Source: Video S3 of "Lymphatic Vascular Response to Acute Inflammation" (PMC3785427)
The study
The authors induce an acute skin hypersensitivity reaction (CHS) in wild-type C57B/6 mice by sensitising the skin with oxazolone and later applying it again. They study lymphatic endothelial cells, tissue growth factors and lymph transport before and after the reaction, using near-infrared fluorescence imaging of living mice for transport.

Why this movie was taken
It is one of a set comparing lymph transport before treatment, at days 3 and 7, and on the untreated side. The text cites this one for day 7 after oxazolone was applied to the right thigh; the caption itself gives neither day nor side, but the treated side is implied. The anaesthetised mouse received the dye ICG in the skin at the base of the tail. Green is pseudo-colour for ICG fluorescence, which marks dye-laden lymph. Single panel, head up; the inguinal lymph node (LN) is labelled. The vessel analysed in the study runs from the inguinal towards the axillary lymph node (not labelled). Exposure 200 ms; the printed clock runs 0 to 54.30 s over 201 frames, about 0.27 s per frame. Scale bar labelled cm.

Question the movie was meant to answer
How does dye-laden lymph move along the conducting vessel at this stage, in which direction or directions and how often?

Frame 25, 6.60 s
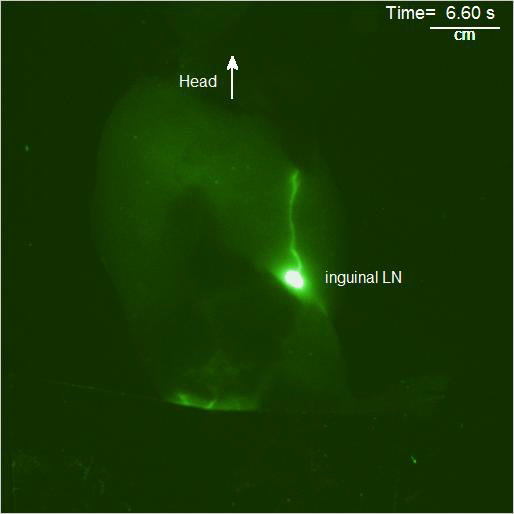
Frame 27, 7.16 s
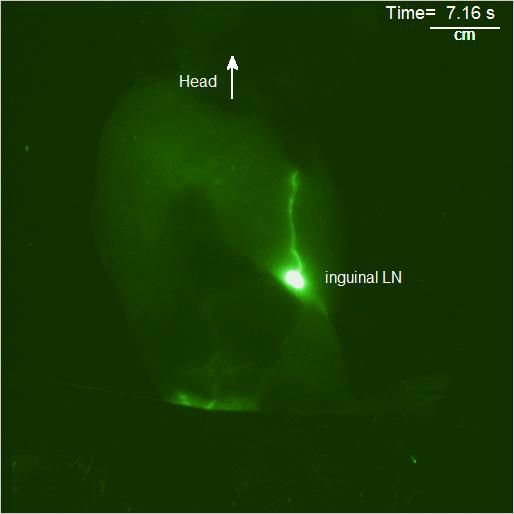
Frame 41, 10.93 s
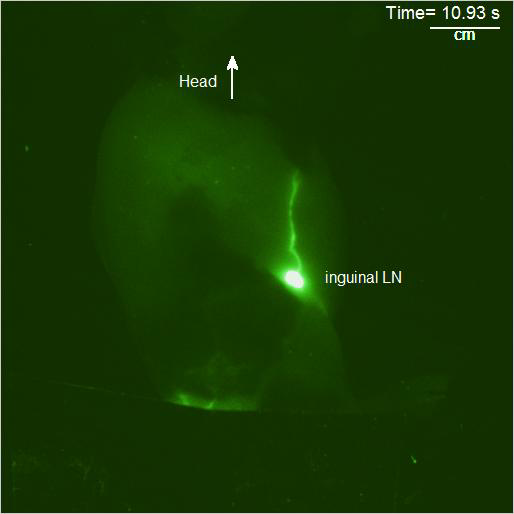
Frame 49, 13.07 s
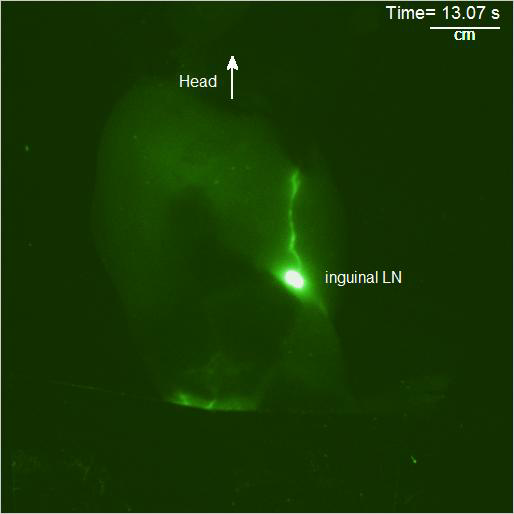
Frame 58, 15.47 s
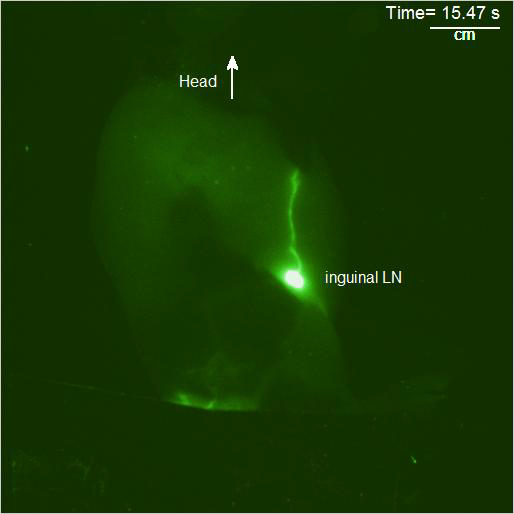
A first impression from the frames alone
Each mid-vessel beat follows every fourth breath, and most onsets fall early in the breathing cycle. In the notes' list of 25 breaths, the mid-vessel beats near 0.5, 10.4, 18, 27-28, 35.5-35.8 and 45.1 s come after breaths 1, 5, 9, 13, 17 and 21 (0.27, 9.05, 17.85, 26.46, 35.49 and 44.32 s). That is every fourth breath without exception, with lags of roughly 0.2 to 1.4 s. The far-stretch emptyings near 7.2, 16, 27.3, 36.8 and 47.2 s also begin within about 1.3 s after a breath, at spacings of 4 or 5 breaths. The notes say muscle, not breathing, moves the lymph because dye shifts in still tissue; that does not exclude breathing as a timing cue. Established: collecting lymphatics respond to stretch. Each breath moves node and tip in opposite directions and straightens the vessel, so it could advance a pacemaker already near threshold. Alternatives: coincidence of a 9 s rhythm with a 2.2 s one, onset times too uncertain to assign phase, or a first beat already under way at frame 1. Breath 25 at 52.94 s should have triggered the next beat, and none is visible by 54.30 s, which is just at the edge of the longest lag.

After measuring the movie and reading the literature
Lymph vessel beats not shown timed by breathing
In this mouse the lymph vessel squeezes about once for every four breaths on average, but only four of six squeezes start early in the breathing cycle and one starts just before the breath said to trigger it, so six beats give no good evidence that breathing sets the timing.

The claim is that each mid-vessel contraction follows every fourth breath and starts early in the cycle, so that breath-driven stretch might cue the pacemaker. The decisive test, changing or stopping ventilation, cannot be done on these movies. What can be tested is timing.

The breathing part is right: the node jumps 25 times, every 2.2 s. The vessel empties six times mid-length, on average every 8.8 s, a ratio of 4.02.

The strict phase claim fails. Fitted onsets are at frames 3.25, 39.5, 64.75, 99.25, 131.0 and 165.75; the preceding breaths are 1, 5, 8, 13, 17 and 21. Beat 3 begins before breath 9. On rows 218-230 signal drops 4.5-5.8 SD at frame 66, in still tissue, one frame before the breath; bands above and below start later. None of 16 non-beat breaths is preceded by such a fall. Beat 2 starts 1.6 s after breath 5. Phase concentration is R 0.26, p 0.69, and 0.29-0.33 with other onset criteria. Beat intervals do not lengthen when the matching four breaths take longer.

Some results point the other way. Four of six onsets lie in the first 30% of the cycle, which chance gives in 6-11% of cases, in a window chosen afterwards. By half-fall times, beats 2 and 3 come just after a breath, which may be how the first reader saw locking. S2 also has a ratio of 4.03, and S4 beats cluster late in the cycle (shuffled p 0.04, uncorrected).

These do not agree with one another. Early onsets are 3 of 8 in S1, 2 of 6 in S2 and 0 of 6 in S4; ratios are 3.1, 4.0 and 4.6; all 26 beats pooled give R 0.13, p 0.63.

I infer two independent rhythms with a chance near-integer ratio (about 87%). Six beats give only 36% power against a loose trigger, so weak influence on some beats stays possible, and mechanism is untested.

The paper passages and figures on this imaging (4, 5, S2) do not relate breathing to beats; ripples in Figures 5C and S2 that I read as breaths are unmarked. The nearest known work is entrainment of isolated rat thoracic ducts to oscillating shear (PMC6456495). In patients the thoracic duct beats about 5/min with and without ventilation (PMC9114659).

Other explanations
(1) Every-beat trigger by breath stretch, 1:4 locking: about 3%. For: ratio 4.02; 4 of 6 onsets early. Against: beat 3 begins before breath 9 on rows 218-230, beat 2 begins 1.6 s after breath 5, R 0.26, no interval tracking, 0 of 3 other movies.
(2) Weak or intermittent influence on some beats: about 10%. For: 4 of 6 early in S3 (6-11% by chance); S4 clustering p 0.04; mechanosensitivity known ex vivo. Against: S3 and S4 favour opposite phases; pooled 9 of 26 onsets at phase below 0.3, about 30% expected, R 0.13, p 0.63; single breaths change mid-vessel signal with no consistent sign.
(3) Breath displacement imitating onsets: real in the far stretch, where the tip loses signal at each breath; it does not explain mid-vessel falls that proceed in still frames.
(4) Clock or splice artefact: one-step layout change at frame 150, between beats.

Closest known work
Nearest: PMC6456495 (opened, passages): isolated rat thoracic ducts entrain to imposed oscillatory shear, depending on the difference between imposed and intrinsic frequency. Same: lymphatic entrainment to a mechanical rhythm. Differs: ex vivo, shear, not breathing, not n:1. Nothing is left as new here, since the locking is not supported.
PMC5147819 (opened, passages): model in which lymphatic oscillators fire from random disturbances or synchronise to weak periodic stimuli.
PMC9114659 (opened, passages): human thoracic duct contracts about 5/min in a ventilatory pause (10 of 10 patients) and during ventilation (seen in 6 of those 10); rate unchanged, phase not tested.
PMC12828174 (opened, passages): review; reported effects range from absent to highly synchronous coupling.
PMC7763507 (opened, passages): review of extrinsic pumping, including respiratory displacement.
PMC7125298 (abstract; text search for respiration, oscillation, entrainment gave no match): axial stretch regulates rat tail lymphatic contraction.
No paper testing n:1 locking of a mouse flank collector to breathing was found in six searches.

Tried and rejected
Hinge-fit onsets with and without breath frames masked; six row bands; four threshold criteria; the reader's own times; far-stretch and tip onsets; nearest versus preceding breath counting; Rayleigh, random-interval, shuffled-interval and rigid-shift nulls; power simulation; pre-breath control frames; the same measurement in S1, S2, S4. Results nearest to locking: 4 of 6 early in S3 (6-11%, post hoc) and S4 clustering late (p 0.07 Rayleigh, 0.04 shuffled, uncorrected). The all-nearest +4 count occurs in about 7% of unlocked simulations for S3, but S3 does not meet it (nearest 1, 6, 9, 13, 17, 21). Not possible here: ventilation change, or a longer recording.

